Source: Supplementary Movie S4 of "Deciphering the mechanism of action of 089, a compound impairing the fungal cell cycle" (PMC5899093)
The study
The authors investigate how 089, a small synthetic bicyclic molecule, acts on fungi, using baker's yeast and then pathogenic fungi, including the mould Aspergillus fumigatus.

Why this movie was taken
It is one of four independent replicates of the treated condition (S1-S4); S5-S8 are the DMSO solvent controls. A. fumigatus A1160 conidia (spores) expressing GFP-labelled histone 1 (H1-sGFP) were grown in Sabouraud medium for 6 h at 37 °C to allow germination, then given 0.4 mM 089. Single panel: green fluorescence over a grey transmitted-light image. Green is meant to report nuclei; the paper also describes particles of the drug as autofluorescent, so green may not be only nuclei. Timing is uncertain: the supplement and methods say one image per hour over 6 h, but the main text says every 10 min, starting 90 min after treatment. The file has 10 frames, about 6 distinct. No clock or scale bar is visible in the first and last frames.

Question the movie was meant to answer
During exposure to 089, what happens to the shape and length of the cells, and to the number and distribution of their nuclei?

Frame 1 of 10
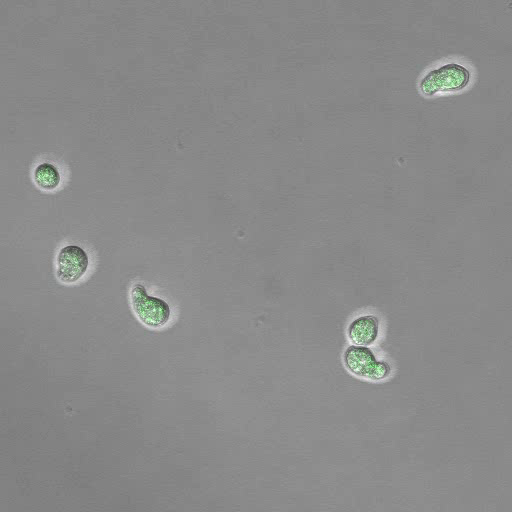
These Aspergillus fumigatus conidia are caught in the switch from dormant spore to hypha. Normally, a conidium takes up water, swells evenly in all directions, and then commits to a single growth site. Vesicles carried along the cytoskeleton deliver membrane and wall-building enzymes to that site, pushing out a germ tube. Nuclei divide without immediate cell division, starting already during swelling in media that support mitosis (PMC7825634), so several come to share one cytoplasm. Histone H1-sGFP should mark each as a compact spot, so the experiment can ask whether 089 stops tip growth, nuclear division or both.

The six cells are at different stages, as expected from a species that germinates asynchronously (PMC7825634): one is small and round, one is swollen and slightly pointed, one is ovoid with a small shoulder that may be a germ-tube initial, and three have a single stubby germ tube no longer than the spore body. Polarity was therefore established in at least those three, though one frame cannot say whether they are still growing.

The fluorescence is granular and fills spore bodies and tubes alike, with no discrete nuclei that I could count. That is already abnormal: in the DMSO controls I compared, even the first frame shows several sharp round nuclei per germling, including rounded cells. Either the histone no longer marks compact nuclei, or its signal is lost or swamped by 089 or the cell's own autofluorescence. The movie cannot tell these apart, so it does not show that nuclei have broken up.

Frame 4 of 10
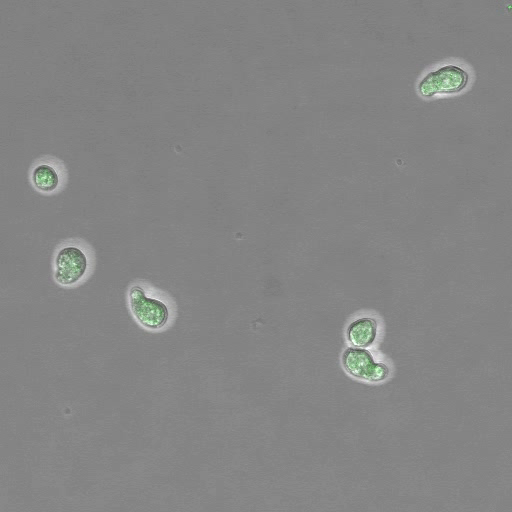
Tip growth has stalled: the three germ tubes keep the same length and blunt outline, the rounded cells have not swollen further, the ovoid cell's shoulder has not become a tube, and no second tube has appeared. A growing tip needs turgor, a steady supply of secretory vesicles and new wall synthesis, so 089 could be acting on any of these or on the energy that drives them. The cells have not burst or collapsed, which argues against gross lysis but does not show that they are alive. Whatever the true frame spacing, this is a real arrest. Over the same three steps, germ tubes I measured in the DMSO controls lengthen by roughly one spore-body width, whereas these walls stay where they were.

Fluorescence still fills bodies and tubes, with some brighter patches but no countable nuclei, so nuclear division cannot be judged. A fluorescent speck outside the cells, at the field edge, may be drug, a reminder that this signal need not be histone.

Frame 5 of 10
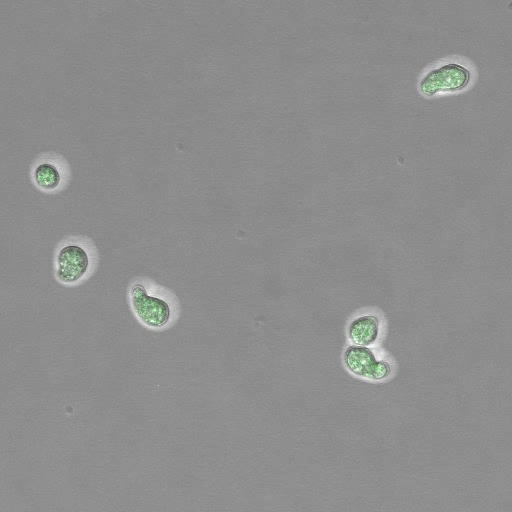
The cells remain arrested: each of the three germ tubes is the same length relative to its spore body, the shouldered cell has not turned its bulge into a tube, and the round cells have neither enlarged nor picked a growth site. All six shift together, so this is field drift, not growth or motility. The spore bodies and tubes keep their contours, so these cells have probably not lost much volume, and any block acts without rupturing the wall.

The coarse texture inside the cells largely keeps its pattern and travels with them through the drift. It therefore probably includes fixed structure in the cytoplasm, although video compression can also carry a pattern from one image to the next. In the touching pair's germling, the fluorescence around the neck of the tube is slightly weaker than before but remains a little above that of the spore body. The pale round spot at the tube tip is present in the transmitted-light image itself, so it is more likely a refractile inclusion or vacuole than a nucleus. No compact spot has split or moved away, and nuclear number remains unreadable.

The object at the field edge is still there but is no longer fluorescent, which weakens its use as evidence for drug particles.

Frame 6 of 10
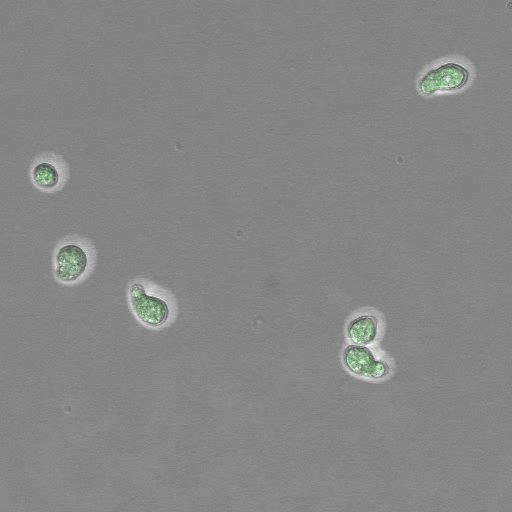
The arrest holds, with no sign of recovery: none of the three germ tubes has lengthened, the shouldered cell has not extended its bulge, and the round cells have neither swollen nor chosen a growth site. Cells at such different stages all standing still suggests that 089 acts on something both swelling and tip extension need, such as energy supply, membrane function or biosynthesis, rather than only on the machinery that picks a growth site. That is a guess; cells that are dead but intact would look the same.

The texture inside the cells is again almost unchanged. The touching pair's germ tube keeps its pale round tip in the transmitted-light image, while the fluorescence at its neck is now almost level with the spore body. A fixed refractile body, probably a vacuole or other inclusion, explains the tip better than a nucleus does: it has neither moved nor divided, and it carries no extra fluorescence. The histone signal elsewhere remains diffuse and grainy, so nuclei still cannot be counted.

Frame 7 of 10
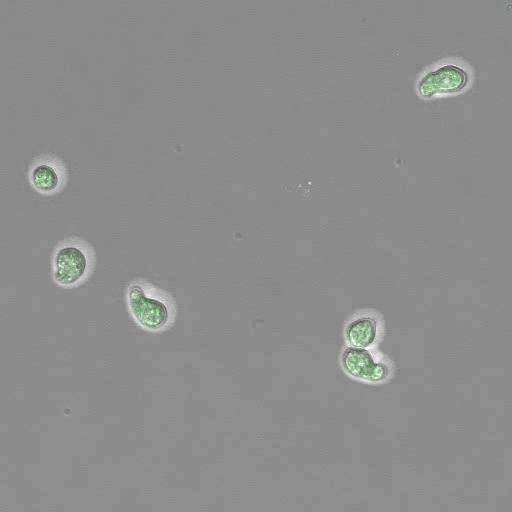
The germlings remain arrested: no germ tube has lengthened, the shouldered cell's bulge has not extended, and the round cells have not enlarged or chosen a growth site. All six have drifted slightly together. Their walls still hold their contours, so whatever 089 has blocked, the cells have neither burst nor visibly shrunk.

The internal landmarks also stand still. The pale tip of the touching pair's germ tube and the pale patch in the middle of the most distant germling's spore body sit where they were in earlier frames, so they are real, fixed differences inside the cells rather than passing noise. Both are visible in the transmitted-light image, and neither has a nuclear outline or has split or moved. Vacuoles or other inclusions are the likeliest explanation. Such stillness suggests that the cytoplasm is not visibly rearranging, while nuclear division still cannot be judged.

A loose cluster of bright specks has appeared in the medium, away from any cell. The specks scatter light but do not fluoresce, so they give no support for fluorescent drug particles; drifting debris is at least as likely, and nothing shows cells releasing them or taking them up.

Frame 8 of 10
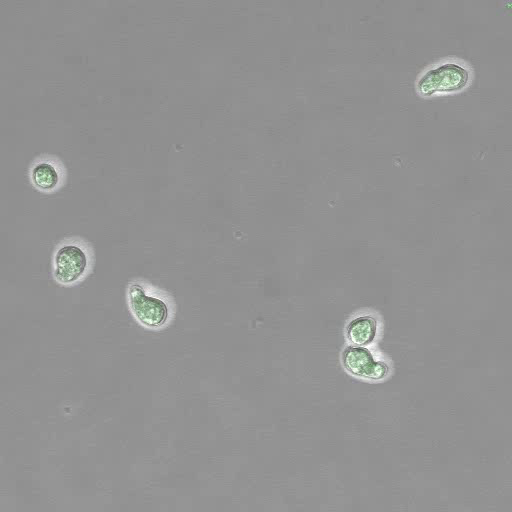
The germlings remain arrested. No germ tube has lengthened, the shouldered cell still has only its bulge, and the round cells have neither enlarged nor polarised.

The change in this image is optical: the contents of all six cells look brighter and gain crisper rims at once, while the outer walls stay in place. In the distant germling and the rounded member of the touching pair, the contents look inset from the wall, but the double contour on that side was already faintly visible in earlier frames and is now sharper. Shrinkage of the protoplast, as after membrane damage or water loss, could widen such a gap. A simultaneous step in every cell fits a small change of focus or illumination better, so I would not call it plasmolysis.

The pale tip of the touching pair's germ tube and the pale central patch of the most distant germling remain in place. Neither resolves into nuclei. The fluorescence looks dimmer here, but it is also coarsened into blocks by video compression, so histone distribution cannot be read and the dimming should not be taken as loss.

The loose specks in the medium have gone, consistent with floating material. The object at the field edge is fluorescent again, so its earlier dimming was weak evidence against drug particles, though its identity is still unproven.

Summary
Germinating *A. fumigatus* conidia first swell, then polarise and push out a germ tube. Turgor, vesicle delivery and new wall synthesis extend the tube while nuclei divide and share its cytoplasm. In 089, these six cells stand still through all ten frames. Three germlings keep short, blunt tubes, an ovoid cell keeps a small shoulder, and two rounder cells neither enlarge nor polarise. After removing the shared field drift, walls and tips move by less than about 4% of a spore-body radius. In the DMSO controls, by contrast, tips advance by roughly half a spore-body width per frame. No treated cell bursts or clearly shrinks, so the block leaves the walls intact, but the movie cannot separate living arrested cells from dead ones.

Fluorescence stays diffuse and grainy, with no countable nuclei. The controls show sharp round nuclei from their first frame.

Elapsed time is uncertain. All ten images differ, giving nine intervals. In the controls I compared, nuclear spots in view increase about 1.6- to 2.3-fold over those intervals. *A. fumigatus* nuclei are reported to divide about every 45 min (PMC7345704), so 10-minute spacing, about 90 minutes in all, fits better than hourly spacing. If imaging began 90 minutes after treatment, the arrest and the loss of visible nuclei may both predate frame 1.

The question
For shape and length the answer is clear: the cells keep their form, no germ tube lengthens and no new one emerges (frames 1–10), while DMSO germlings elongate and branch under the same nominal imaging. Two other treated replicates I compared (S1, S3) also stand still, so 089 treatment, rather than the imaging, is the likely cause.

For nuclear number the movie gives no answer, because no frame resolves nuclei. For distribution it shows that the compact nuclear H1-sGFP pattern of the controls is absent, and stays absent. Dispersed or lost histone signal, or masking by 089 or cell autofluorescence, could explain this, so it shows neither nuclear fragmentation nor blocked division. Six cells, uncertain timing, video compression and possibly different display scaling limit the conclusion.

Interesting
First, cells at different stages all stop (frames 1–10). 089 may hit a shared need such as energy, membrane function or biosynthesis, though death would look the same. I am confident of the standstill, not its cause. Washout, viability dyes, and ATP and membrane-potential measurements would test it.

Second, discrete nuclei are absent even in frame 1, although DMSO controls show them clearly. Histone may have left the nuclei, its signal may have been lost, or other fluorescence may mask them. I am confident of the absence, not of the cause. DNA staining, confocal stacks, and treated cells lacking GFP would separate these.

Third, pale features inside the cells, at the touching pair's tube tip and in the middle of the distant germling, stay in place throughout. They show in the transmitted-light image, so vacuoles or other inclusions are likelier than nuclei. From frame 8 onward all cells' contents look brighter with sharper rims, probably from focus or illumination, though slight protoplast shrinkage is not excluded. Vacuole and membrane dyes with z-stacks would test both.

